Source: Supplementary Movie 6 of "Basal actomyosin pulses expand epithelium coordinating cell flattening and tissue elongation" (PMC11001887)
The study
The authors film live egg chambers dissected from female flies, at about stages 10B to 12, when the oocyte grows quickly. They follow the basal side of the follicle cells, the epithelium that surrounds the oocyte, and test what Rac1, Rho1 and focal adhesions do there.

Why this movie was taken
It is the Rho1 inhibition condition, to be compared with a wild-type movie. Follicle cells express dominant-negative Rho1 (Rho1DN), switched on by warming the flies to 29 °C for 8 h before dissection. Left panel: E-cadherin-GFP, used to see cell boundaries. Middle: LifeAct-RFP, which labels F-actin, including basal stress fibres. Right: merge, E-cadherin green and LifeAct red; the arrow runs from posterior (P) to anterior (A). Egg chambers were slightly compressed to reduce their curvature. The printed clock is in minutes, 0 to 120, with 25 frames (about 5 min apart). Scale bar 10 µm.

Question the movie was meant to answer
When Rho1 is inhibited, what happens over time to the shape, size and position of follicle cells, and to their basal F-actin?

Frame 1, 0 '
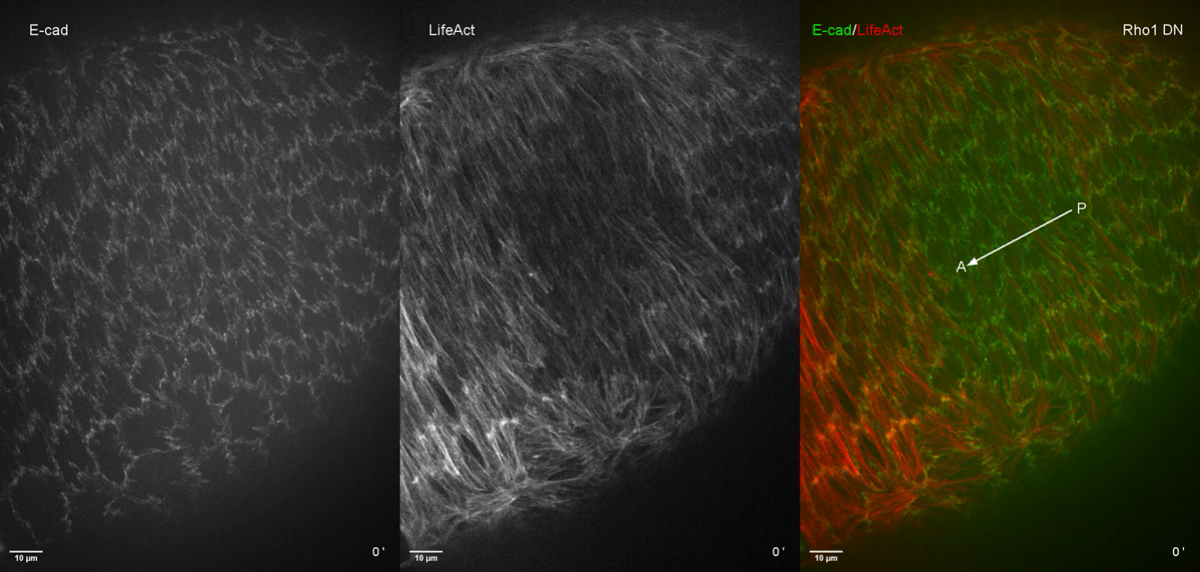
The follicle cells form a one-layer epithelium around the growing oocyte, and we are looking at their basal face, which lies on the basement membrane. There, parallel actin-myosin bundles (stress fibres) anchor through integrin-based focal adhesions. In wild-type egg chambers they run across the anterior-posterior axis and are known to act like a corset, resisting widening so that the chamber elongates. Rho1 normally sustains this contractility through Rho kinase and myosin II; at earlier stages Rho1DN blocks basal myosin intensity and pulsing (PMC5399299). The movie asks how cells hold their shape, size and position when that input is weakened while the oocyte expands beneath them.

Rho1DN has already been induced for 8 h, so this is not an untreated baseline. The cells still form a continuous sheet, and over most of it E-cadherin traces jagged, comb-like borders, probably the interdigitating filopodia known to extend from stress fibre ends in these cells (PMC7174421). At the posterior edge some cells are already rounder, less combed and poor in fibres. LifeAct shows that many fibres survive elsewhere and still lie roughly perpendicular to the P-to-A arrow. The F-actin is uneven: dense, thick bundles with dark slits between them toward the anterior, fanned and crossing fibres near the lower margin, and sparse, faint fibres in the central cells. That central weakness may reflect real fibre loss, or a focal plane slightly above or below the basal cortex.

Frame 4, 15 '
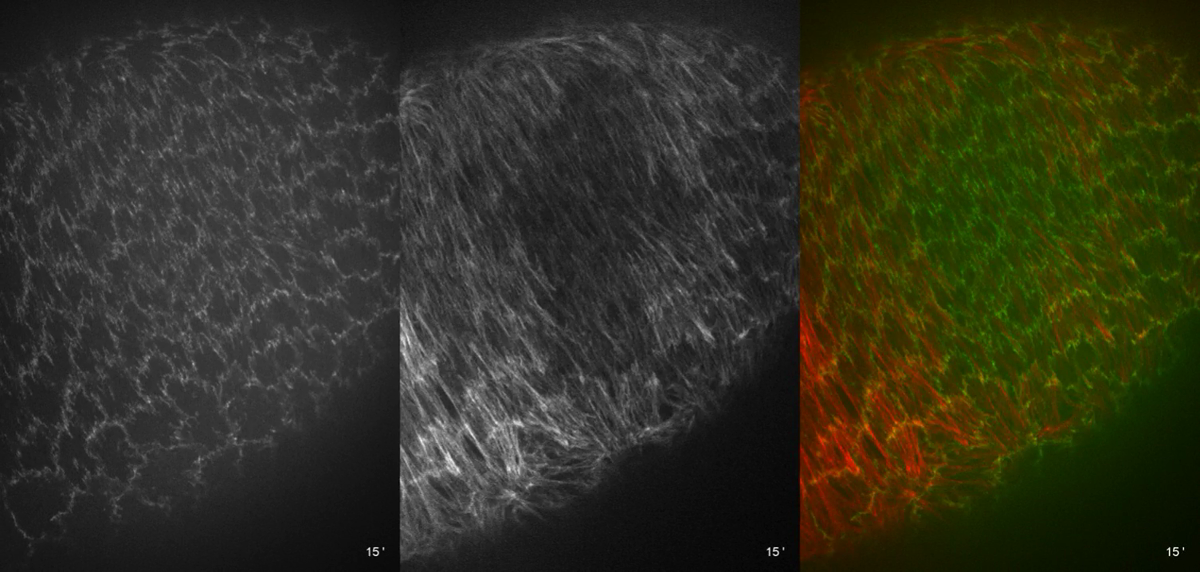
Over these 15 minutes the epithelium mostly holds its organization, while F-actin begins to realign near the lower margin. On the inner side of this margin the crossing fibres start to give way to bundles that stand more upright and converge toward the edge, but crossing fibres and arcs along the rim remain abundant at 15'. The change proceeds stepwise through successive time points, suggesting that filaments are being reoriented, disassembled and replaced rather than simply disappearing. Altered tension could permit this, but the tissue curves away here and shifts slightly, so tilt or focus may contribute.

The thick anterior bundles and the dark slits between them stay almost in place, so these cells probably remain well anchored to the basement membrane, with enough residual Rho1 activity, or already-built fibres, to keep their structure. Cells toward the lower margin and posterior, by contrast, slide together by roughly 1 to 3 µm toward the posterior. The central cells still have faint, roughly parallel fibres: their weakness persists but does not clearly spread. E-cadherin still outlines a continuous, jagged mosaic, with no convincing gap or neighbour exchange. The sheet does not collapse on this timescale.

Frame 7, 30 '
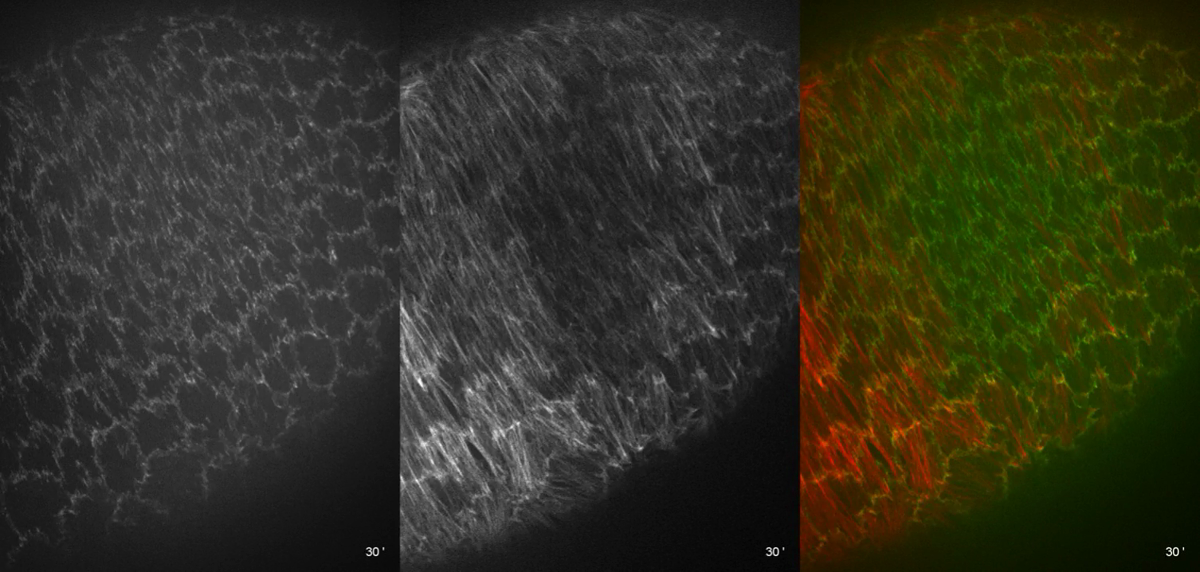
The follicle cells on the posterior and lower side lose some basal stress fibre coverage while keeping their junctions. Between 15' and 30' more cells there show darker interiors between remaining bundles, although others keep long, discrete cables. The fibre-poor cells' E-cadherin outlines become smoother, more rounded polygons with less combing. Fewer anchored bundles could let these cells relax, but a slightly deeper optical section through the curved tissue would also show cleaner borders and fewer basal fibres. Rho1 inhibition need not be the cause: wild-type follicle cells at this stage also lose fibres and round up from the posterior and the flanks, though later in their movie.

At the lower margin, the crossed fibres and a bundle running along the rim give way by 30' to shorter upright bundles, though one marginal cell keeps transverse fibres. The opposite flank realigns similarly, its edge-following fibres yielding to parallel ones. The anterior bundles remain dense and their dark slits persist, so the response is uneven. The marginal and posterior cells have by now moved about 3 to 5 µm posteriorward since 0', while the anterior bundles moved less than 1 µm; this probably reflects rolling or stretching of the sheet. I see no clear neighbour exchange.

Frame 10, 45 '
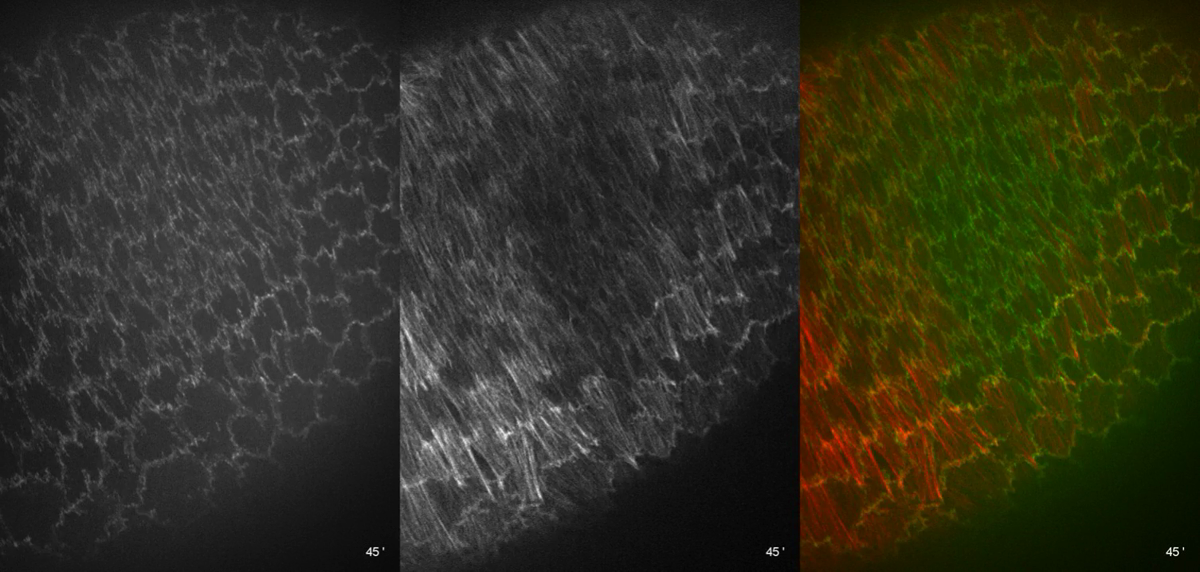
Basal F-actin keeps redistributing within individual follicle cells, with no sheet-wide collapse. In the marginal cell that held transverse fibres, those fibres thin out step by step until only a faint meshwork remains. Its neighbour's crossed fan resolves into straighter, more parallel bundles. Unanchored or poorly tensed filaments are probably being dismantled, while bundles still fixed at both ends persist. The anterior bundles flanking the dark slits fit this: they stay in place and stand out as discrete cables with sharp ends, presumably at focal adhesions.

On the posterior side, several cells show distinct bundles inside smooth E-cadherin outlines, beside neighbours that are nearly fibre-free, so fibre loss does not sweep evenly through the sheet. The central fibres are unchanged and still very faint. LifeAct changes gently overall: at the scale of a cell it varies by about 2 to 3% between time points, against about 8% in the wild-type movie's early phase, consistent with the block of basal actomyosin pulsing reported for Rho1DN (PMC5399299), although the two displays are scaled separately. More complete polygons now appear along the lower margin, but a shift in tissue or focal plane could reveal them, so I cannot claim cell spreading. The junctions remain continuous, without clear neighbour exchange.

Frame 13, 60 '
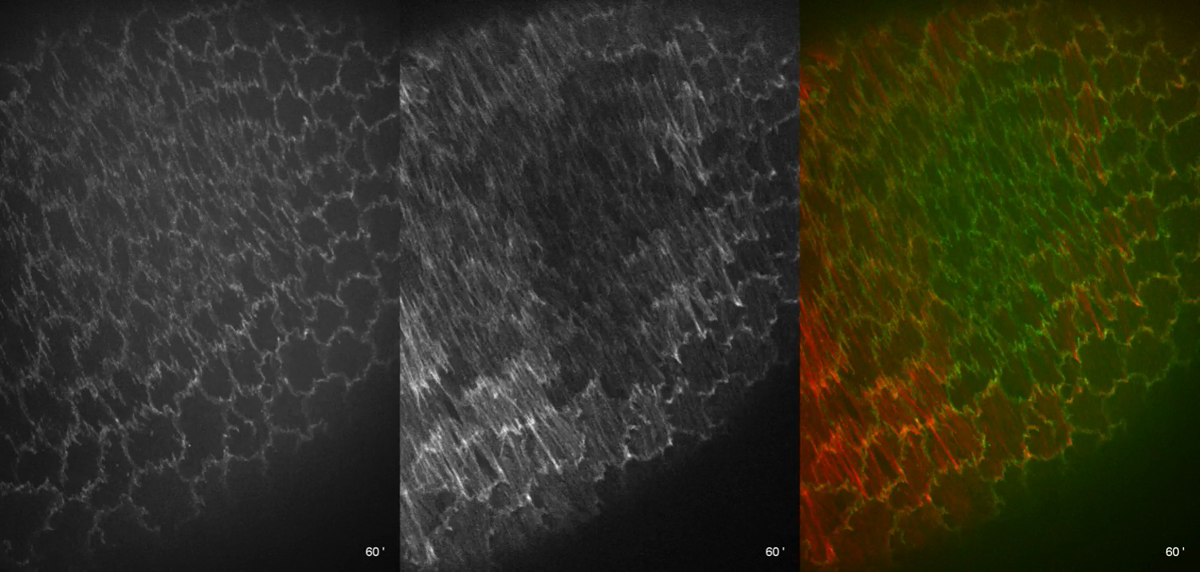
Marginal follicle cells weaken their internal stress fibres while F-actin stays strong at the cell border, but the weakening is shallow and fluctuates. At 45' two neighbouring lower-margin cells hold fairly continuous parallel bundles. By 50' to 55' their LifeAct interiors dim by about a tenth and become finely fibrous, then recover in part by 60', while their edges stand out as bright and scalloped. The prominent upright bundle in a nearby cell fades mainly between 50' and 60', without returning. Internal bundles are thus probably turning over, some being rebuilt and some not, while cortical actin persists. A slightly deeper section through this curved margin would also favour borders over basal fibres.

E-cadherin outlines there are more complete, rounded polygons, consistent with relaxation, though real spreading remains unproven. The thick bundles and dark slits between them persist beside these cells, and some posterior cells keep or sharpen discrete bundles, so the response still varies from cell to cell. Central fibres stay very faint, as before. Junctions stay continuous, with no clear neighbour exchange.

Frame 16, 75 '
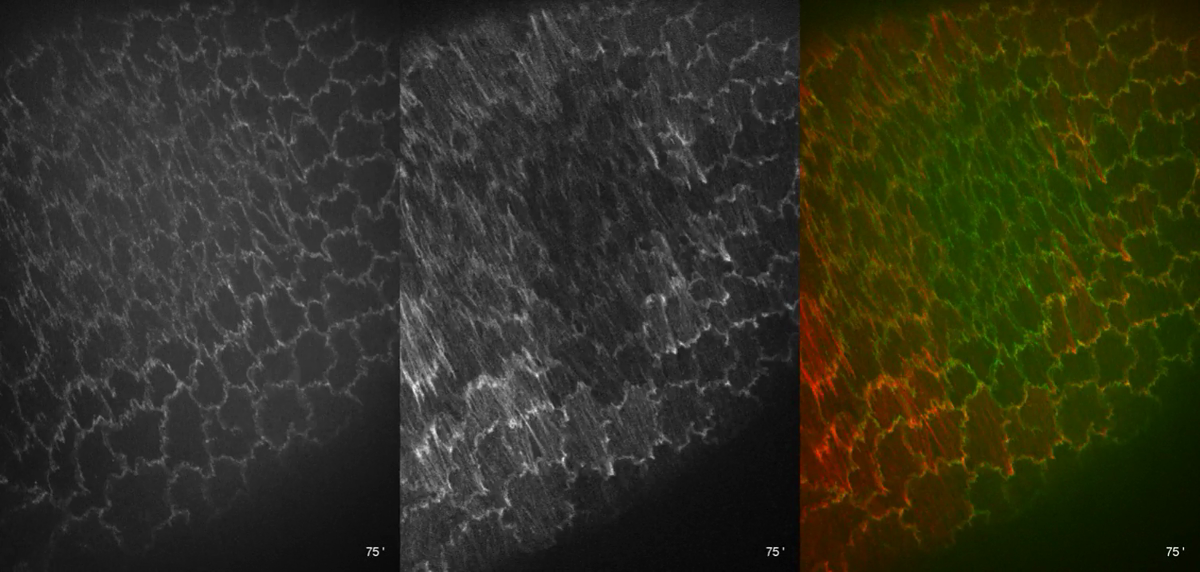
The loss of basal stress fibres now reaches anterior follicle cells whose thick bundles had looked stable. Beside the dark slits near the lower margin, several bundles thin or disappear stepwise. By 70' to 75' one of these cells shows a broad, dim interior ringed by scalloped LifeAct, matching a large, nearly complete E-cadherin polygon. Bundles there probably lose tension and disassemble while border actin survives, letting the basal surface relax outward. Weak Rho1 could favour this, but wild-type cells pass through a similar change at about this time, so it may be the normal expansion of this stage proceeding without full contractility. Its edge is clearer than before, so I can suggest widening here, though a change in focus could add to the effect.

The response remains uneven: the most anterior bundles stay dense, and in one marginal cell nearby the parallel bundles strengthen again around 65' before fading, so its shift to border actin is incomplete and not one-way. Toward the posterior, a long straight bundle becomes shorter and splayed by 70', consistent with lost anchorage or tension. Central cells remain fibre-poor. The lower-margin cells now reverse their earlier drift and move together about 2 to 5 µm toward the anterior, while central and most anterior cells stay put. Junctions stay continuous, without clear neighbour exchange.

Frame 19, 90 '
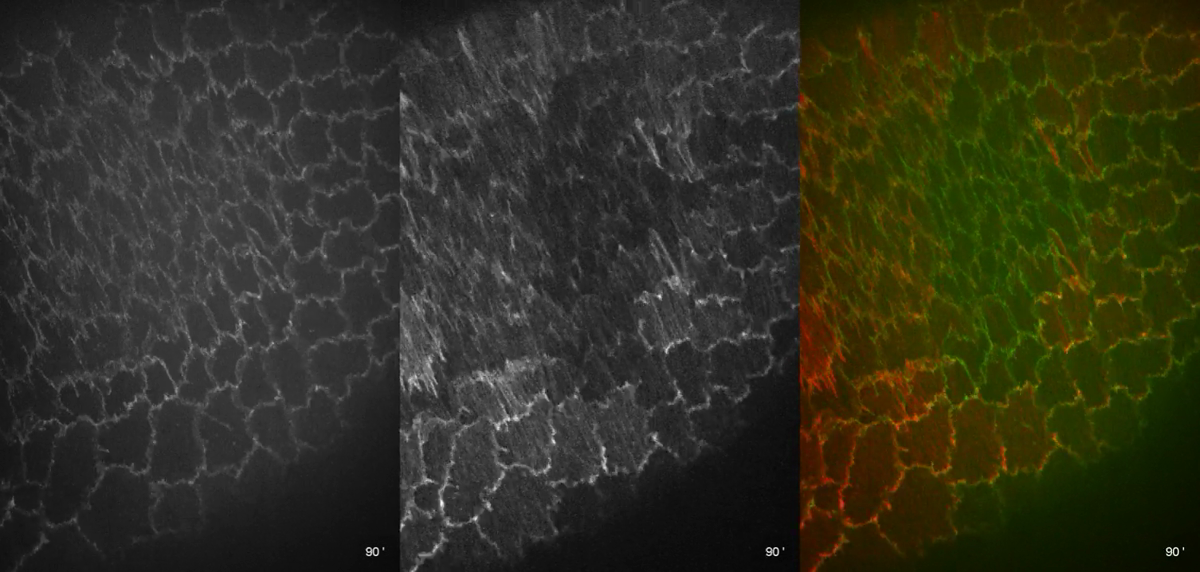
The lower-margin follicle cells largely switch from stress fibres to border F-actin. In one of them the parallel bundles strengthen once more at 80', but by 85' these have become fine striations, and by 90' the interiors are nearly even while LifeAct forms a more continuous, less scalloped line along the borders. The change has also spread anteriorly along this margin, where thick bundles at 75' give way to rings of border actin. Bundles probably disassemble faster than they are rebuilt, and fewer anchored ends pull the border into points. Because wild-type cells also exchange bundles for border actin as they expand at this stage, the switch itself cannot be credited to Rho1 inhibition. The finest striations may be lost partly to softer image detail from 90', but the vanished thick bundles are not.

Cell spreading is now convincing. A posterior cell, away from the curved lower margin, widens along the anterior-posterior axis from about 12 µm at 75' to about 20 µm at 90' as its bundles fade, its neighbours staying distinct on both sides. Marginal polygons also become smoother and larger, and move a further 3 to 6 µm anteriorward.

The adjacent row keeps short bundles, the most anterior cables persist over a smaller area, and a few posterior cells retain straight cables. Central cells stay fibre-poor. Junctions remain continuous, without clear neighbour exchange.

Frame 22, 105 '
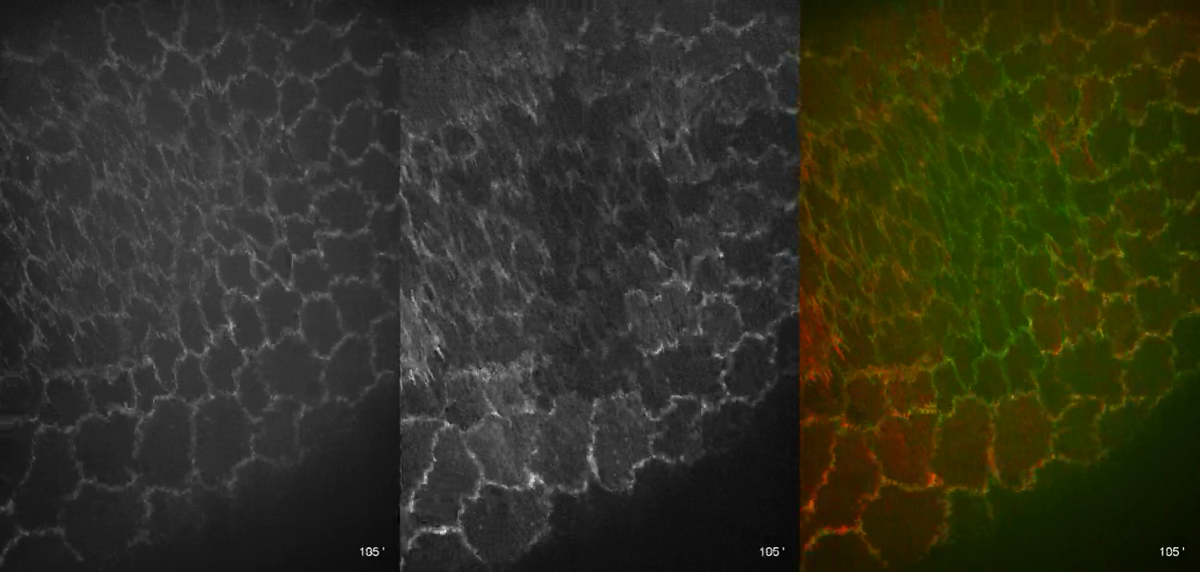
Stress fibre loss now spreads to follicle cells that had resisted it. In the row next to the lower margin, the short bundles still clear at 90' thin by 95' and are mostly gone by 105', leaving a diffuse interior under a persistent frayed actin edge. The posterior straight cables shrink to stubs, mainly after 95'. Even long-lived bundles probably fail to be renewed, as also happens when wild-type cells expand. Bundles on the far side of the sheet blur into haze, which I weigh less because fine detail softens in both channels here. Mean LifeAct stays level, so bleaching does not explain the loss.

Marginal cells keep enlarging: one that can be outlined grows from about 390 to 465 µm² of basal area, and its anterior neighbour's outer border moves away from the sheet while the inner border stays nearly put. This fits basal relaxation, though rolling of the curved tissue could contribute. The marginal cells also move 4 to 7 µm anteriorward in these 15 minutes, whereas posterior cells and the anterior cables move by less than 1 µm. The wild-type sheet advances anteriorward too, and over a broader area, so the shift need not mean weak anchoring; expansion of the cells could push it. Central E-cadherin borders stay combed, and junctions remain continuous.

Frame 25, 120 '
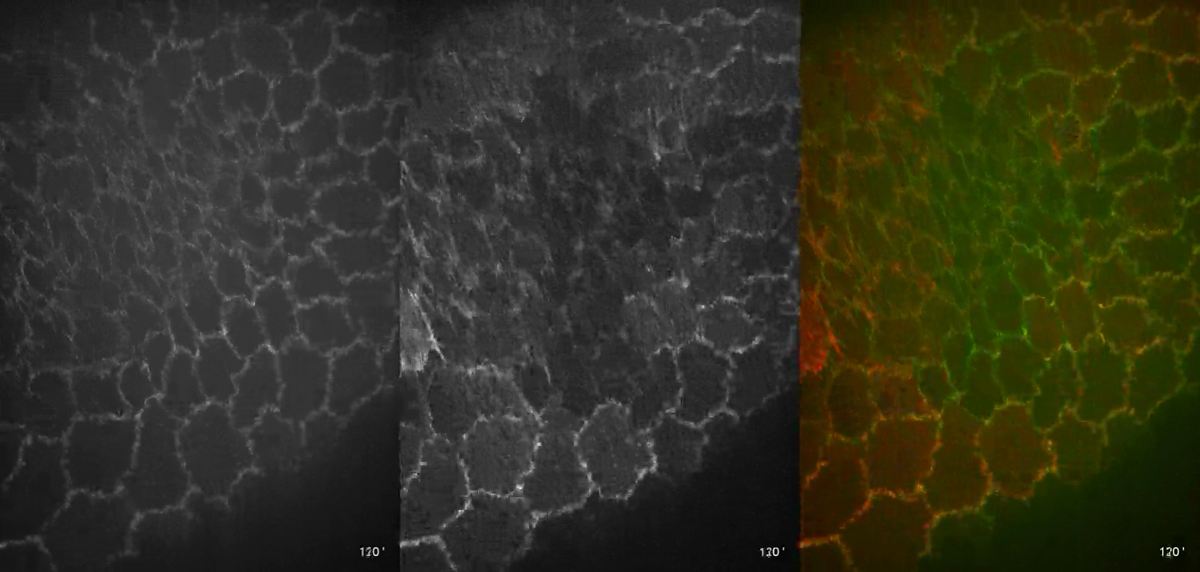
The follicle cells approach full relaxation along the lower margin. Two marginal cells now have nearly continuous, rounded rings of border F-actin around almost fibre-free interiors. Over these 15 minutes each gains roughly 10 to 15% in basal area, reaching about 515 µm², about twice what they covered when first outlined at 60' to 85'. The overall growth is in both axes, not only along the anterior-posterior one. Real basal spreading is therefore likely, probably because bundles no longer constrain the surface, though tissue rolling or focus could still contribute.

In the adjacent row, oblique LifeAct lines stand out around 115', but E-cadherin runs along the brightest of them, so they are mainly borders of rounding cells; only faint hazy stripes lie between, and no convincing set of fibres returns. Elsewhere along the anterior side, bundles break into shorter pieces, but one dense anterior cell and a short posterior bundle persist.

E-cadherin outlines more smooth polygons toward the posterior, while central borders stay combed. Over two hours, Rho1DN cells thus lose stress fibres unevenly and spread, with junctions still continuous and no clear neighbour exchange. Wild-type cells do likewise, after a phase of brighter, strongly changing actin bundles that this epithelium lacks, so it is that missing phase, rather than fibre loss itself, that more plausibly reflects weak Rho1.

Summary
Follicle cells enclose the growing oocyte, and their basal stress fibres, anchored to the basement membrane, normally tense each cell and resist tissue widening. Rho1 sustains these fibres through Rho kinase and myosin II. At 0', after 8 h of Rho1DN, many fibres still lie across the anterior-posterior axis and most E-cadherin borders are jagged, though central cells are fibre-poor and some posterior-edge cells are already rounded. By 30' crossed fibres at the margins align, and more posterior cells smooth and darken. From 45' to 80' bundles in lower-margin cells weaken and recover by turns while scalloped border actin stands out. From 75' to 90' thick-bundled anterior cells also lose bundles, leaving rings of border F-actin, and cells visibly spread. By 105' to 120' long-lived bundles shorten or vanish, and marginal cells become wide, rounded polygons of about 500 µm², roughly twice their area at 60' to 85'. Loss is uneven: central cells stay faint throughout and one dense anterior cell persists. Junctions stay continuous, so adhesion outlasts the basal contractile array.

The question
With Rho1 inhibited, follicle cells lose basal stress fibres while border F-actin persists (60', 90', 120'). Outlines change from jagged to smooth polygons, first at the posterior and lower margin (0', 30', 90'), while central borders stay partly combed. Cells enlarge, in both axes for the marginal cells outlined and strikingly along the anterior-posterior axis in one posterior cell (75' to 90'). Marginal cells drift 3 to 5 µm posteriorward by 30', then about 10 µm or more anteriorward after 60'; posterior and central cells barely follow. There is no clear neighbour exchange. The wild-type movie matters here: over the same two hours its cells also lose fibres, keep border actin and spread from the posterior and flanks, so none of these changes is specific to Rho1DN. What differs is that wild-type actin fluctuates about three to four times more between time points and forms brighter bundles before spreading, and that its sheet advances anteriorward more broadly. Display scaling differs between movies and this is one chamber of each. Mean LifeAct stays level, so bleaching does not explain the loss, but fine detail softens in both channels after 90', so late loss of faint fibres is less certain.

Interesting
First, cells spread with little sign of the strong actin pulsing seen in wild type (0' to 120'). Rho1DN is known to block basal myosin pulsing at earlier stages (PMC5399299). Pulses may therefore be dispensable for spreading but help control its extent or stability. The contrast in fluctuation is fairly certain, its role a guess. Matched-stage movies with a myosin reporter and cell areas, and acute Rho1 inhibition at different times, would test it.

Second, border F-actin survives and looks more continuous as bundles vanish (60' to 120'), in Rho1DN as in wild type. It may be a less Rho1-dependent pool, perhaps built through Rac1 and Arp2/3. The persistence is fairly certain, the mechanism a guess. Inhibiting Arp2/3 or Rac1 alongside Rho1DN, with z-stacks, would test it.

Third, E-cadherin borders smooth as cells spread marginally, yet central borders stay combed despite faint fibres from 0'. The combing probably marks intercellular filopodia, which are known to depend on Cdc42 rather than Rho1 and to begin retracting at stage 10B (PMC7174421), so smoothing may be normal maturation that reaches the central cells late or not at all. Confidence is low to moderate. Imaging a filopodial marker in uncompressed wild-type and Rho1DN chambers would distinguish retraction from lost tension.

